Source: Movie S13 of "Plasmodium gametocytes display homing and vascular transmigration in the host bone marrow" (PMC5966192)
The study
The authors use intravital microscopy of living, anaesthetised mice, mainly infected with the rodent malaria parasite Plasmodium berghei, to follow where parasite stages are found in tissues such as bone marrow and spleen and how they behave there. They compare infected red blood cells with the host's own immune cells.

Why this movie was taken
It is a host-cell reference with no parasites mentioned, from a Lys-GFP control mouse. There is one panel and one colour, green (GFP). Lys-GFP normally means GFP driven by the lysozyme gene, brightest in myeloid leukocytes such as neutrophils and macrophages; the paper does not explain the reporter, and other tissue also looks green here. The caption places a vessel wall at the bottom of the image. The organ, frame interval and scale are not given for this movie, and no clock or scale bar is visible in the frames shown. The file has 36 frames of 512 by 512 pixels.

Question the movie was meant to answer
How do leukocytes behave in the tissue and at the vessel wall of a control mouse?

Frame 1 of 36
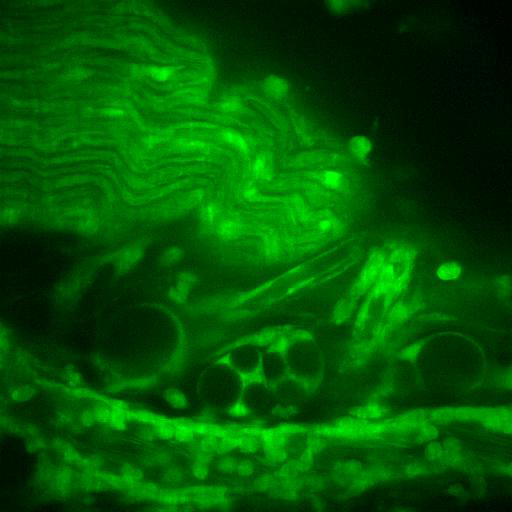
This is living connective tissue beside a blood vessel, where leukocytes can pass between the circulation and the tissue. In Lys-GFP mice GFP is normally strongest in neutrophils and weaker in monocytes and macrophages, but here stroma also glows (broad expression or autofluorescence), so signal alone does not identify a leukocyte.

The vessel wall forms a bright, continuous band, and many rounded, leukocyte-sized cells crowd against its lower side, probably the lumen. Above it, adipocytes appear as dark lipid droplets inside thin cytoplasmic rims. One cluster holds several smaller droplets separated by bright cytoplasm, either a multilocular fat cell or several small ones packed together. The wavy, parallel bundle is probably crimped collagen or a nerve, with brighter cells lying within or on it. A few compact, rounded cells sit alone in the tissue and are good leukocyte candidates.

In other vessels, leukocytes roll on selectins, arrest through integrins, crawl and then cross the endothelium. The crowding suggests that many cells are already held at the wall, perhaps encouraged by surgical exposure, but one frame cannot separate adherent cells from passing ones. The movie will test which cells stay, crawl or flow, without parasites as a stated influence.

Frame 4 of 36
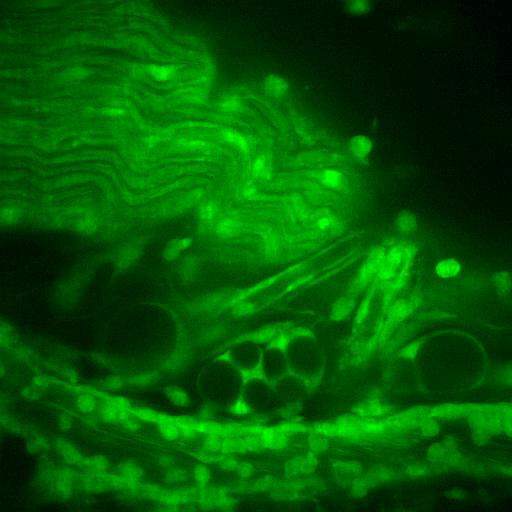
Individual leukocytes are crawling through a tissue framework that barely moves. Beside the large adipocyte, one irregular cell becomes pear-shaped, shifts away from the vessel and dims, probably leaving the focal plane. Its neighbour elongates while edging toward the fibre bundle. A rounded cell also emerges progressively at the tip of the short fibrous strands, probably migrating up or down into focus. These shape changes fit amoeboid migration, in which actin pushes the front forward and myosin squeezes the rear. Other compact cells, including the one between the fat and the vessel wall, stay put, so motility is uneven.

Below the wall, the rounded cells rearrange from frame to frame, though several near the wall hold their places between the last two frames, consistent with adhesion or slow rolling. Thin streaks parallel to the wall change between frames and are probably cells smeared by fast flow, which supports reading this side as the lumen. No cell is seen crossing the wall.

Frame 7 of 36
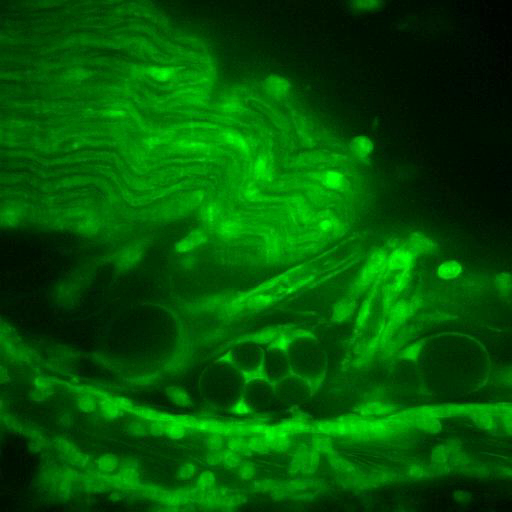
Leukocytes keep migrating through the tissue, apparently using its fibres as surfaces to crawl on. The elongated cell beside the large adipocyte advances steadily along the lower edge of the wavy bundle by roughly half a cell length and becomes rod-shaped, while its pear-shaped neighbour fades further. The rounded cell at the tip of the short strands moves down onto them and flattens, so it was migrating within the plane as well as possibly in depth. This suits leukocytes probing a substrate with actin-driven protrusions. The cell between the fat and the wall remains parked.

The slender pair of strands looks more like a small vessel: a rounded body edges in between them from the end nearer the large adipocyte, further at each step, as a cell entering a narrow tube would. In the latest frame the space ahead of it is also mottled, perhaps by passing cells or a focus change.

In the large vessel, a clump stays beneath the wall while individual cells shift, and streaks still come and go nearby, so adhesion and flow coexist. No crossing is visible.

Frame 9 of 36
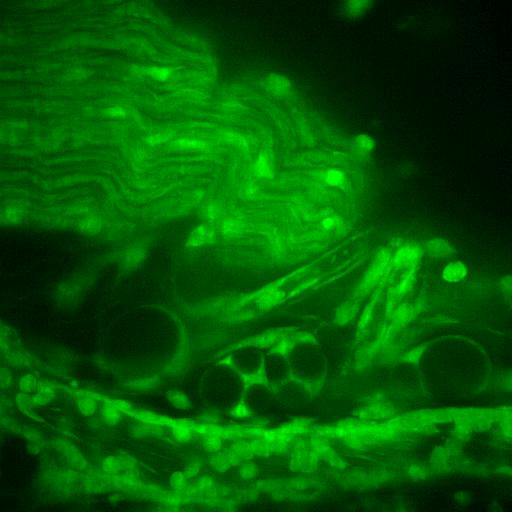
The leukocyte following the fibre bundle now seems to be wedging against it rather than gliding past. Its rod shape broadens into a triangle as it enters the notch at the bundle's lower edge, perhaps because actin-driven protrusions spread and probe for a gap. The flattened cell at the tip of the short strands shifts sideways and stands clear of them, so its contact was probably brief. The bright cell beside it rounds up but, allowing for a slight shift of the whole tissue, hardly travels.

Between the paired strands, the rounded body that entered earlier keeps creeping along, by about a third of a cell width per frame, while small fragments ahead of it come and go from one frame to the next. Slow, blunt advance behind quickly changing fragments favours a small vessel in which a stiff cell is squeezing along, though a slight focus change may contribute.

In the large vessel, two rounded cells keep their places under the wall, consistent with firm adhesion, while others appear upstream or downstream of them and streaks persist. No crossing is visible.

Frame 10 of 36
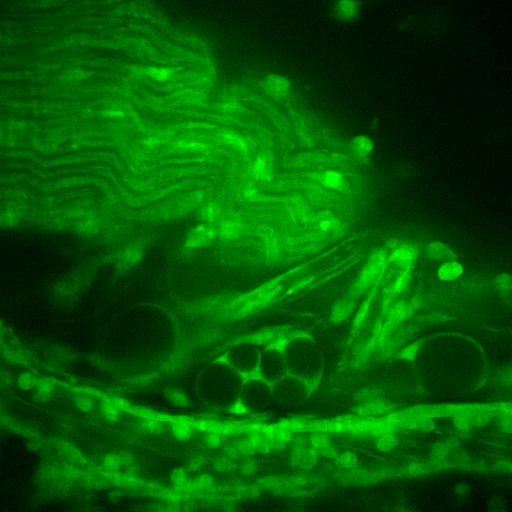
Blood flow is rearranging the loosely held leukocytes, while a subset keeps its grip on the vessel wall. Cells crowding the lumen at the far left have gone or moved on, yet several rounded ones under the upper wall, and a few near the lower margin, remain where they were once a small shift of the whole tissue is allowed for. Further along, two rounded cells now stand out in the lumen, either newly arrived or newly in focus. With less crowding, the lower bright margin looks more like the opposite wall, so leukocytes probably line both sides of a venule. Firm attachment through integrins would explain the stationary cells. No crossing is visible.

In the tissue, the triangular cell remains in its notch, and the bright cell by the short strands becomes oval while barely travelling, so changing shape does not mean migrating. Between the paired strands, the rounded mass becomes elongated but its front hardly advances, as if briefly held. The slender bright piece ahead has not moved since the first frame, so it is probably part of the vessel wall, such as an endothelial cell body, rather than a travelling cell.

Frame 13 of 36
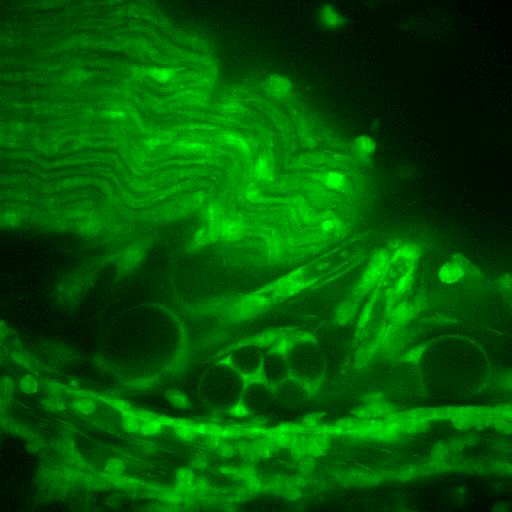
Tissue leukocytes keep crawling while flow clears loosely held cells from the vessel. The isolated cell beyond the fibre bundle advances at every step, against the slight tissue shift, and turns from rounded to irregular, as expected for amoeboid migration. The dimmer cell beside the short strands slides around its bright neighbour, which rounds up and stays put. The triangular cell in the notch narrows and merges with the bundle's edge; it may be squeezing between fibres, or leaving focus.

Between the paired strands, separate rounded bodies give way to a block, then a longer mass with small pieces ahead, and its front advances about half a cell width per frame. Their confinement again favours a small vessel carrying cells.

In the main vessel, the two prominent lumen cells are gone, yet the central clump persists beneath the wall, consistent with adhesion. A pointed profile lies along the tissue side above this clump. It probably belongs to a dim body that began clear of the wall, settled onto it a few frames ago and has now slid along its outer face, so a leukocyte crawling outside the endothelium fits better than one just emerging. No passage through the wall is visible.

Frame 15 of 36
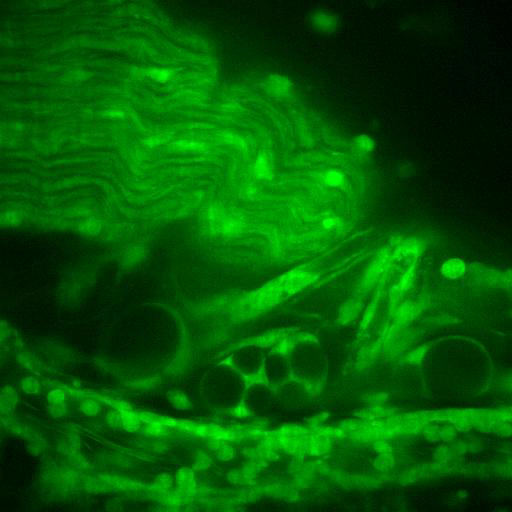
Leukocytes are collecting in the main vessel, probably because flow there has eased. The fast-flow streaks beneath the central wall thin out by the latest frame, while separate round cells become resolved across the lumen and new ones line up under the wall at its left end. Slower flow lowers the drag on each cell and gives selectins and integrins longer to catch, though a small focus change could also sharpen these cells. A few streaks remain at the left, so flow has not stopped.

In the small vessel, the loose pieces ahead disappear and a dense, blunt-fronted column now fills the tube, suggesting cells queuing in a narrow channel. Dark spots in it could be unlabelled red cells.

In the tissue, the dim leukocyte leaves its bright, rounded neighbour and stretches away from it, so their contact was brief. The notch cell and the isolated cell beyond the bundle blur, probably leaving focus. The pointed profile stays on the tissue side of the wall without visibly crossing or detaching.

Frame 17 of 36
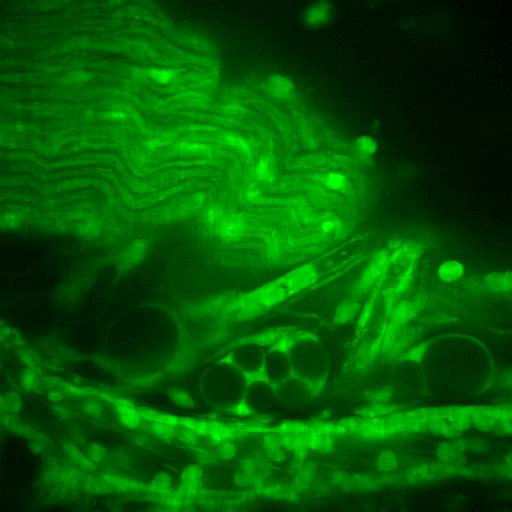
Leukocytes in the main vessel are turning over while an adherent group stays. At the left end, most of the row that lined up under the wall has dispersed or dimmed, so much of that contact was probably brief, below the strength of firm integrin arrest. The central clump and a few cells along the opposite wall hold their places. Faint streaks persist, so flow continues, and my suggestion that it had eased remains uncertain.

The small vessel's dense column slows, its blunt front gaining only about a quarter of a cell width over the two steps, while dark gaps change within it and small pieces reappear ahead. The column is therefore slowed rather than sealed, and its contents still rearrange.

In the tissue, the dim leukocyte moves further from its bright, parked neighbour and becomes compact again, as if pulling in its rear. The isolated cell has turned and now heads back toward the field's edge. The notch cell has not returned; instead a brighter tip grows from a dim, stationary body about two cell lengths away, nearer the large adipocyte, probably a second leukocyte reaching toward the bundle. The pointed profile shrinks to its tip without visibly crossing.

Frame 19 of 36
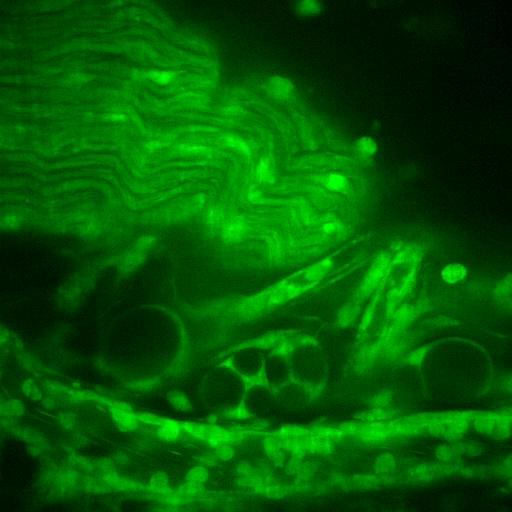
The column of cells in the small vessel is speeding up again and starting to break up. Its front advances about half a cell width per frame, further than the slight tissue shift explains, and the small dark gap behind it widens until the leading mass looks partly separate. Uneven advance is typical of cells squeezing through narrow vessels, where one stiff leukocyte can hold back those behind it. Unlabelled red cells or plasma could fill the gap. The pace is also close to that of the crawling tissue leukocytes, so active crawling along the tube could contribute.

In the main vessel, one cell hangs beneath the wall for a single frame and is then gone, while its neighbour stays and rounds up, so brief and firm contacts occur side by side. The central clump persists despite continuing streaks. A tiny knob appears on the tissue side of the wall and stays, but it is too small to call an emerging leukocyte. The pointed profile further along has almost faded.

In the tissue, the isolated cell keeps migrating toward the field's edge. The second leukocyte stretches further out from the dim body near the large adipocyte and reaches the lower edge of the bundle.

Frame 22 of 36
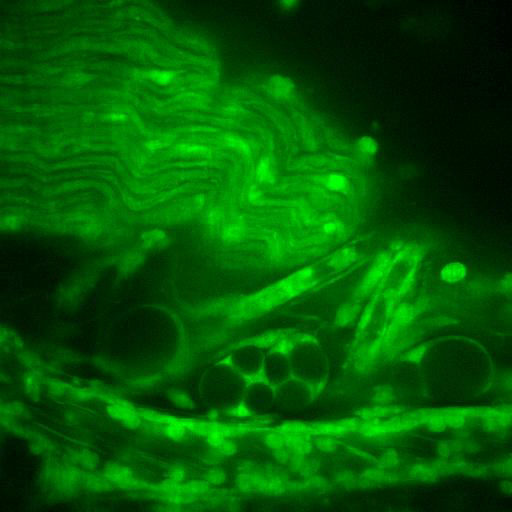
The column in the small vessel has now split, which supports the notes' reading of cells being carried through a narrow tube. The leading mass and the blunt column behind it both move on by well over one cell width, beyond the tissue shift, with a dark gap now spanning the tube between them. The follower pauses in the last step, yet over the interval both keep nearly the same pace. Such matched movement suggests that a common force, probably slow flow limited by stiff leukocytes, drives the train; unlabelled red cells or plasma could fill the gap.

In the main vessel, fast-flow streaks return strongly at the left and a long one appears beside the central clump, yet the clump holds, as firm adhesion predicts. A pair of cells near the opposite wall sits further along by the end, through either a slip or replacement.

In the tissue, the isolated migrating cell is leaving the field. The second leukocyte separates from the dim, stationary body behind it and becomes lobed against the bundle's lower edge, as a cell extending several protrusions would. The tissue-side knob is now a distinct small sphere on the wall. No crossing is visible.

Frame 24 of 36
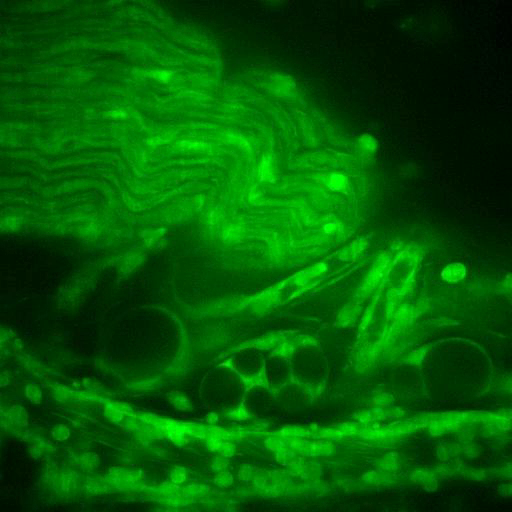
The small vessel's column is breaking up further while still advancing. The leading mass and the narrower, bright-tipped body behind it keep moving at a similar pace, so the gap between them persists. A second dark gap opens within the column late in the interval, leaving dimmer material behind, as expected when stiff leukocytes and the cells behind them move unevenly through a narrow tube. Unlabelled red cells or plasma probably fill these gaps.

In the main vessel, several separate, rounded leukocytes become visible at the left end by the latest frame, while streaks there weaken. This could mean slower local flow and new arrivals, but a slight focus shift, also evident in the fat droplets, could reveal cells already there. The central clump still grips the wall.

On the tissue side, the knob looks rounder and brighter, a second one appears above the central clump, and another small body joins the wall below the large adipocyte. They could be perivascular cells or the first parts of emerging leukocytes, but the focus shift prevents calling them emigration. The second leukocyte at the bundle's edge becomes triangular without clear travel, suggesting probing, and the isolated migrating cell has almost left the field.

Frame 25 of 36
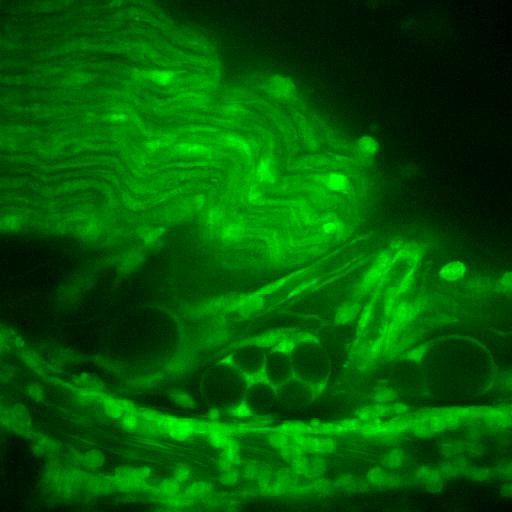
The small vessel has suddenly cleared: after many frames of slow creeping, its packed column and the leading mass disappear within one interval. Most likely the obstruction gave way and the cells behind it were swept on, as happens when a stiff leukocyte finally deforms enough to pass through a narrow vessel. The focus has shifted slightly, dimming the large adipocyte, but the vessel's two thin walls stay sharp around an almost empty lumen, so focus alone is a poor explanation. Slender bright pieces remain along the walls where they were at the start, so they are probably endothelial cell bodies, and a rounded body stays at the trailing end.

In the same interval, the small bodies below the large adipocyte give way to a lobed, cell-sized body against the tissue side of the main vessel's wall. A leukocyte spreading out beneath or beyond the endothelium would look like this, as would a perivascular cell entering focus; the passage itself is not seen.

In the main vessel, the separate round cells at the left end vanish or dim as streaks return, which suits weakly held cells carried off by faster flow. The central clump still holds beneath the wall, with streaks on both sides. The tissue-side knobs persist.

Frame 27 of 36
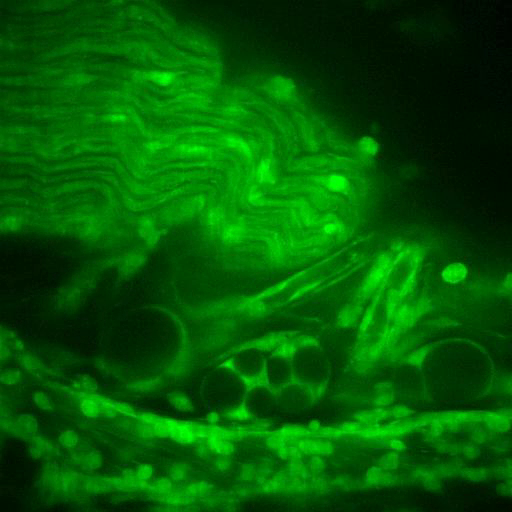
Flow in the main vessel seems to slacken again, so leukocytes that were passing too fast to resolve now appear as separate cells. Streaks cross the lumen for the first part of the interval, then largely vanish as rounded cells appear at the left end and across the channel. Streaking and resolved cells have alternated several times, suggesting intermittent flow. The large adipocyte also sharpens, so a focus shift may reveal some cells that were already there.

The central clump proves to be layered: the cells hanging deepest into the lumen are lost stepwise, while those against the wall stay. Outer cells probably held on to other leukocytes and met more drag, whereas the inner ones grip endothelium. Below the large adipocyte, a bright cell becomes attached to the lumenal face just where the lobed body sits outside. Since the outer body does not shrink, they are probably two cells at one favoured site.

The small vessel stays nearly empty between its sharp walls, supporting real clearance. The slender pieces along it remain in place. The knob above the central clump grows while keeping its position, as a slowly emerging cell could, but neither knob detaches.

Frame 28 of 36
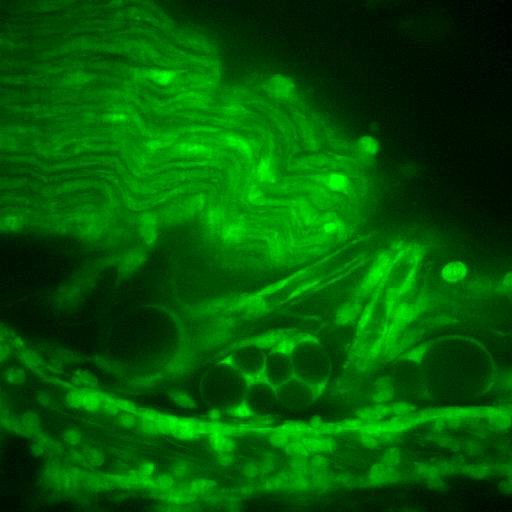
Leukocytes are gathering again along the upper wall of the main vessel, even though flow continues. At the upstream or downstream end near the large adipocyte, where one bright cell and dimmer neighbours lay before, an almost continuous row now lines the wall and one rounded cell sits just beneath it. Fine streaks return across the lumen while some separate cells fade, so the slackening I described was brief at most. Capture from passing blood, or crawling along the endothelium, could fill the row; a slight focus change may exaggerate it.

The central clump keeps its inner cells and again has a rounded body at its lumenal tip, perhaps the dim one already below it. Outer positions therefore seem to turn over rather than only being lost.

In the tissue, the second leukocyte at the bundle's edge draws in its side arm and becomes oblong, now pointing into the bundle, as if it has chosen one leading front. The small vessel remains nearly empty. The lobed body opposite the lumenal row stays rounded against the outer face of the wall, and the tissue-side knobs stay attached, so no crossing is seen directly.

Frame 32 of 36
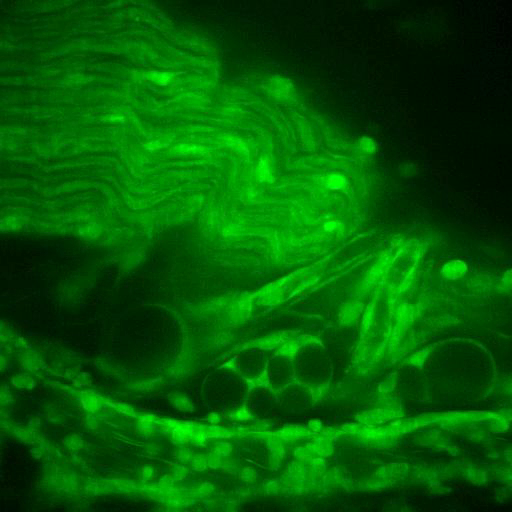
The small vessel is filling again, this time from its trailing end. The rounded body waiting there edges forward at each step, further than the slight tissue shift, and by the end forms a blunt-fronted block between the walls, with a dark gap separating it from material behind. This favours a new leukocyte, or a short train of them, being squeezed in slowly as blood pressure pushes against the narrow tube.

In the tissue, the second leukocyte withdraws into the fibre bundle: its body fades among the fibres until only a tapering rear points back toward the fat. This resembles a migrating cell trailing its uropod, although loss of focus could contribute. Below the large adipocyte, the lobed body on the outer face of the wall sends a second lobe along it, as a leukocyte starting to crawl away would.

In the main vessel, the row along the upper wall thins to separate cells, so most of those contacts were brief. Rounded cells still hang in groups beneath the central wall, but individual positions change as streaks weaken.

Both tissue-side knobs keep their places, the one above the central clump becoming larger. A flattened cell beside the wall near the right-hand adipocyte also becomes clearer. No crossing is visible.

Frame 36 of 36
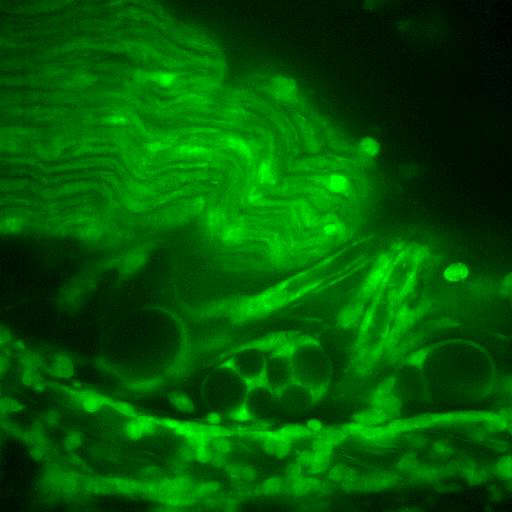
A leukocyte leaves the wall of the main vessel on its tissue side. Below the large adipocyte, the lobed body shifts its bulk into the lobe it had extended, until the original site is empty except for a small knob and one rounded cell lies about a cell width further along, clear of the wall. This is amoeboid crawling outside the vessel, and the best candidate here for the end of emigration, though its passage through the endothelium was never seen.

The small vessel is plugging again. The block at its trailing end hardly advances, while material behind closes the dark gap early in the interval and packs into one dense column. A stiff leukocyte in front probably sets the pace while pressure drives followers into it.

In the main vessel, streaks surge and then weaken, yet attached cells remain beneath the central wall. A short stack finally hangs from it, perhaps through leukocytes sticking to one another.

Near the right-hand adipocyte, an upright body fills in above the flattened one, which remains; perivascular cells gathering there or a focus shift could explain it. The two tissue-side knobs remain attached to the wall.

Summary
The tissue contains a venule-like vessel, fat, a fibre bundle and a probable capillary, with leukocytes exchanging between flowing, attached and crawling states. No clock or interval is given, so times are frame numbers. In the main vessel, rounded cells crowd the upper wall at frame 1. By frame 10 the lumen is less crowded, yet a subset stays on, and groups still hang from the wall at frames 25 and 36 despite flow streaks. Integrin-mediated arrest, known from other venules, probably holds the inner cells, while outer ones turn over. In the tissue, two leukocytes reach the fibre bundle in turn: one wedges into a notch by frames 9–10 and merges with it by 15; another appears two cell lengths away from frame 17, probes with several protrusions and withdraws among the fibres by 32. The cell between fat and wall stays parked throughout. In the small vessel, a blunt front enters by frame 4 and creeps about a third of a cell width per frame until 24, splitting on the way; the tube clears by 25 and refills from its trailing end by 36. On the tissue side of the main wall, a lobed cell appears by frame 25 and has crawled off by 36.

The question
Partly. Leukocytes in this control mouse behave unevenly: some adhere for many frames, others touch the wall briefly or pass as streaks (frames 10, 19, 25, 27, 36), and in the tissue some migrate while neighbours stay still (frames 4–32). Adhesion with turnover, and tissue crawling, are clear. Emigration is probable but not resolved. The lobed cell leaves the outer face of the wall, and two small spheres on that face grow in place (from frames 17 and 23), but no cell is followed from lumen to tissue. The authors' legend does name diapedesis, placing it at the image centre and top rather than at this wall. Without interval or scale, absolute speeds cannot be given, and broad GFP or autofluorescence leaves cell types unproven. Surgical exposure may also have raised adhesion, so this may not be a true resting state.

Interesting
The small vessel plugs, clears and plugs again (frames 15, 25, 36). Neutrophils are linked to capillary stalling in mouse brain [PMC10020508], so leukocytes may intermittently block perfusion here. The column's pace is close to that of tissue leukocytes (a third to half a cell width per frame), so crawling inside the tube is an alternative to passive squeezing; the leading mass and its follower keeping step, and the sudden clearing, favour flow. I am moderately confident. Plasma dextran, anti-Ly6G and faster imaging would separate these.

Cells hang from the main vessel's wall in layers (frames 25, 27, 36), the deepest being lost first. Leukocytes may capture one another, since L-selectin binds PSGL-1 on other leukocytes [PMC5437312]. Confidence is low to moderate, because overlap in depth could mimic stacking. Z-stacks and blocking antibodies would test it.

The wall below the large adipocyte may be a favoured exit. A small tissue-side body shrinks to a knob there by frame 6, and the lobed cell appears at the same place by 25 and leaves by 36, again with a knob behind. In inflamed venules, neutrophils crawl outside the endothelium and leave repeatedly at hotspots, often near mast cells [PMC9672103]. Confidence is low, because the knob could be a fixed perivascular structure. Labelling endothelium (CD31), pericytes, mast cells and neutrophils, with longer three-dimensional imaging, would decide.

